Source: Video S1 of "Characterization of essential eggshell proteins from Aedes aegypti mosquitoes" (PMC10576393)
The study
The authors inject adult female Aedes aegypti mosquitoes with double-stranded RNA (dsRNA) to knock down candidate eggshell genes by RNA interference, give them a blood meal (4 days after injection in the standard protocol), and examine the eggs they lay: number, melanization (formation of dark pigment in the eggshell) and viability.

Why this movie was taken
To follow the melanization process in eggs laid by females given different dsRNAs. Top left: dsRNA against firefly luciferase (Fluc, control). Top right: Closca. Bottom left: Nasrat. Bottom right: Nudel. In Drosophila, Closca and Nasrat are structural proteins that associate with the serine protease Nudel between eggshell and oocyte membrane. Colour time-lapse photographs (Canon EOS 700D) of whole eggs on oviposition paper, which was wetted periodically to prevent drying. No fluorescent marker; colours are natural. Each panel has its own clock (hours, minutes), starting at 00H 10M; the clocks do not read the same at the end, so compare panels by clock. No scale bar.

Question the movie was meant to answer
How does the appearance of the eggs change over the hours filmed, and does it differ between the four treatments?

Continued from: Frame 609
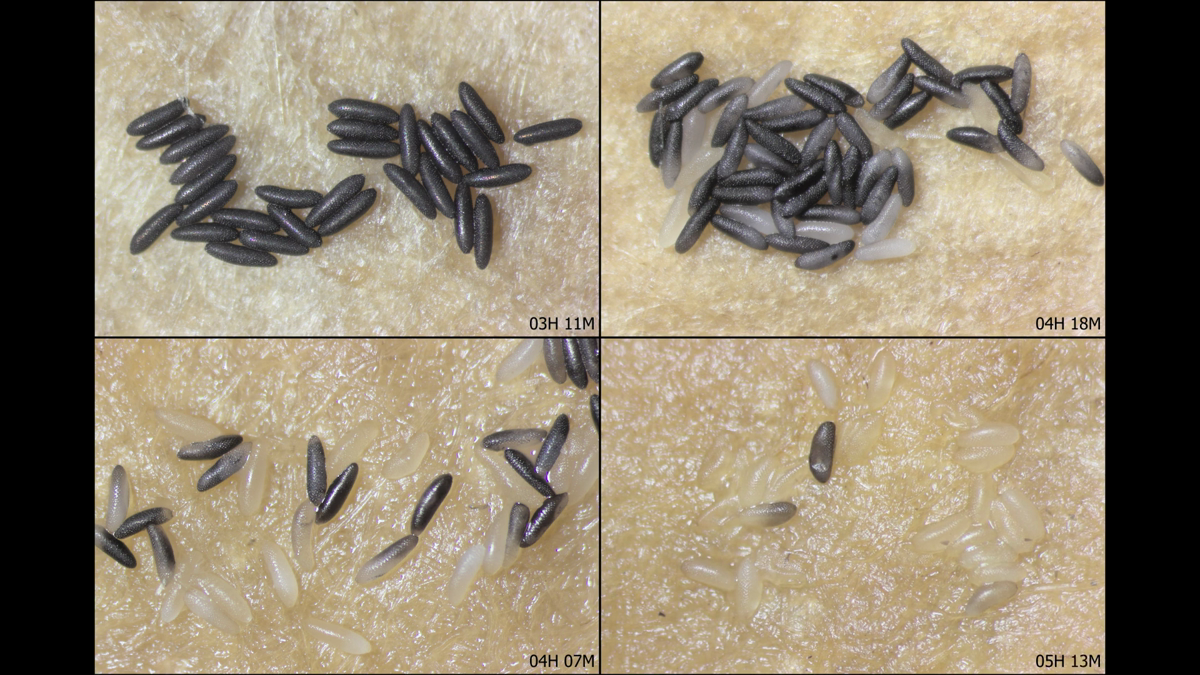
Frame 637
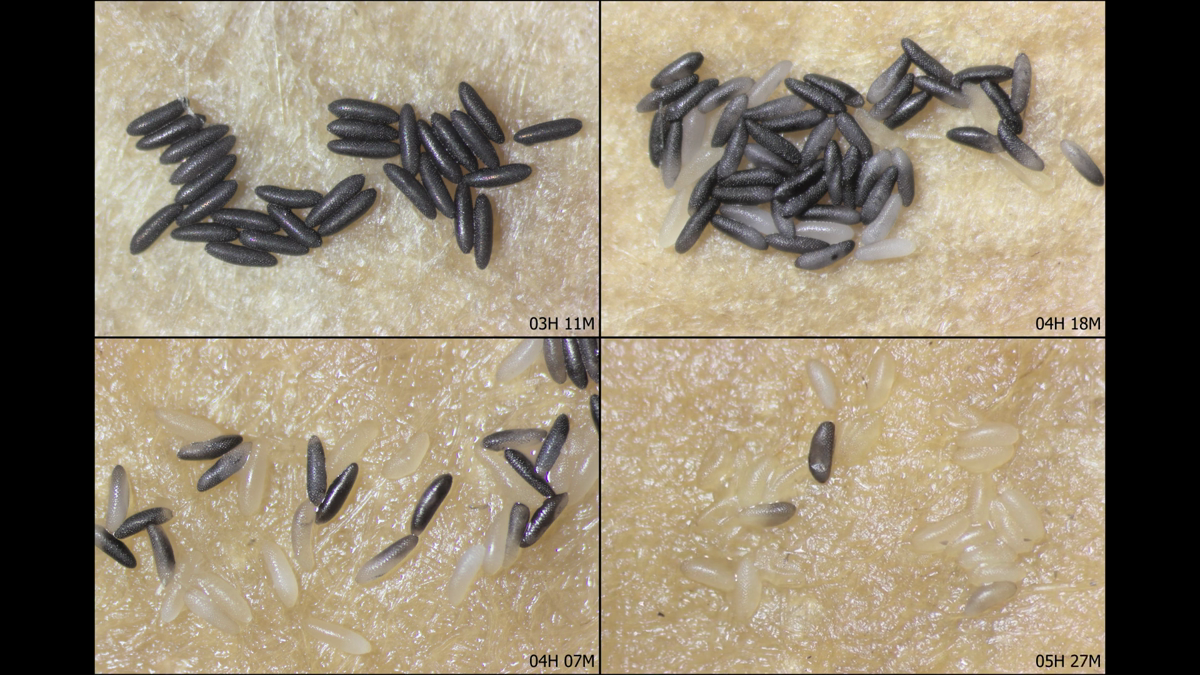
The Nudel eggs, the only ones still being followed, show no clear change between 5 h 13 min and 5 h 27 min. No further egg starts to melanize, the two-toned egg keeps its grey and pale ends, and the weakly grey egg at the clutch edge does not convincingly deepen. The dent in the darkest egg also holds its shape, so any fluid loss there is now too slow to see over 14 minutes.

This stability fits most Nudel shells lacking working melanization chemistry rather than running late: about 21 of 25 show no pigment nearly three hours after control eggs were near black. Two are clearly dark in whole or in part, one is weakly grey and one has only a faint grey end. Nudel knockdown gives the most severe phenotype here, with Closca and Nasrat milder and patchier. That could reflect a larger role for the protease, but stronger knockdown or differences between the females would look the same. The movie does not test whether any of these eggs are viable.

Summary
The mother's ovary builds the eggshell, mostly from follicle cells, although in Drosophila the oocyte itself secretes Closca and Nasrat (PMC10697589). Known mosquito biology has phenoloxidase chemistry in the endochorion darken the shell after laying. All four clutches were pale at 10 min. By 44 min many Nudel eggs, several Nasrat eggs and a minority of Closca eggs had become translucent, probably because faulty shells let fluid move in or out. Control eggs stayed opaque, greyed from about 1 h 5 min, and were nearly uniformly black by 2 h 34 min.

Nearly all opaque Closca eggs started on the control schedule but many darkened unevenly, while Nasrat eggs followed from about 1 h 32 min. Many pale regions in both groups filled in later: strongly two-toned eggs fell from 29 to 17 of 49 sampled Closca eggs between 2 h 34 min and 4 h 18 min, so slow melanization explains part of the pattern. Other eggs or ends stayed pale. In the Nudel clutch, one egg greyed from about 2 h 25 min and a second from about 2 h 50 min. A third, at the edge, turned weakly grey from about 3 h 50 min, and a fourth gained only a faint grey end. The other 21 or so were unpigmented at 5 h 27 min, mostly translucent, and several had folded or flattened.

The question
Yes, appearance changes and differs between treatments. Control eggs all blacken (01H 05M to 02H 34M). Closca and Nasrat clutches become mixtures of dark, two-toned and translucent eggs (01H 25M to 04H 18M and 04H 07M), with Nasrat starting later and keeping proportionally more pale eggs. Nudel eggs mostly lose opacity and fail to pigment (00H 22M to 05H 27M).

The movie answers clearly for these clutches, but only partly for the genes: it shows one field per treatment, knockdown strength and exact laying times are not shown, and the clocks stop at different times. It cannot show the mechanism or viability.

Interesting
1. Opacity loss precedes and predicts pigment failure: none of the roughly 30 sampled eggs already clearly translucent at 1 h 25 min visibly darkened later, while all four pigmenting Nudel eggs were still opaque then. Opacity is not sufficient, since some opaque Nudel eggs never pigmented. A leaky shell may lose enzyme or substrate. I am fairly sure of the association, not the cause. Test: dye uptake and phenoloxidase activity in individually tracked eggs.

2. Knockdown eggs often darken from one end. Many pale ends catch up, but some borders last, including one Nudel border for over an hour. Enzyme activation or retention may differ along the shell. The pattern is clear; its axis is unknown. Test: identify the micropylar end, then map enzyme and apply substrate to pale regions.

3. The darkest Nudel egg creased at about 3 h 45 min, when its paper looked driest, and kept the dent. This may be a shell defect, but melanized wild-type Aedes eggs also shrink when dried before the serosal cuticle forms (PMC5679640). Confidence is low, from one egg. Test: dry pigment-matched control and Nudel eggs for the same time and compare water loss and denting.

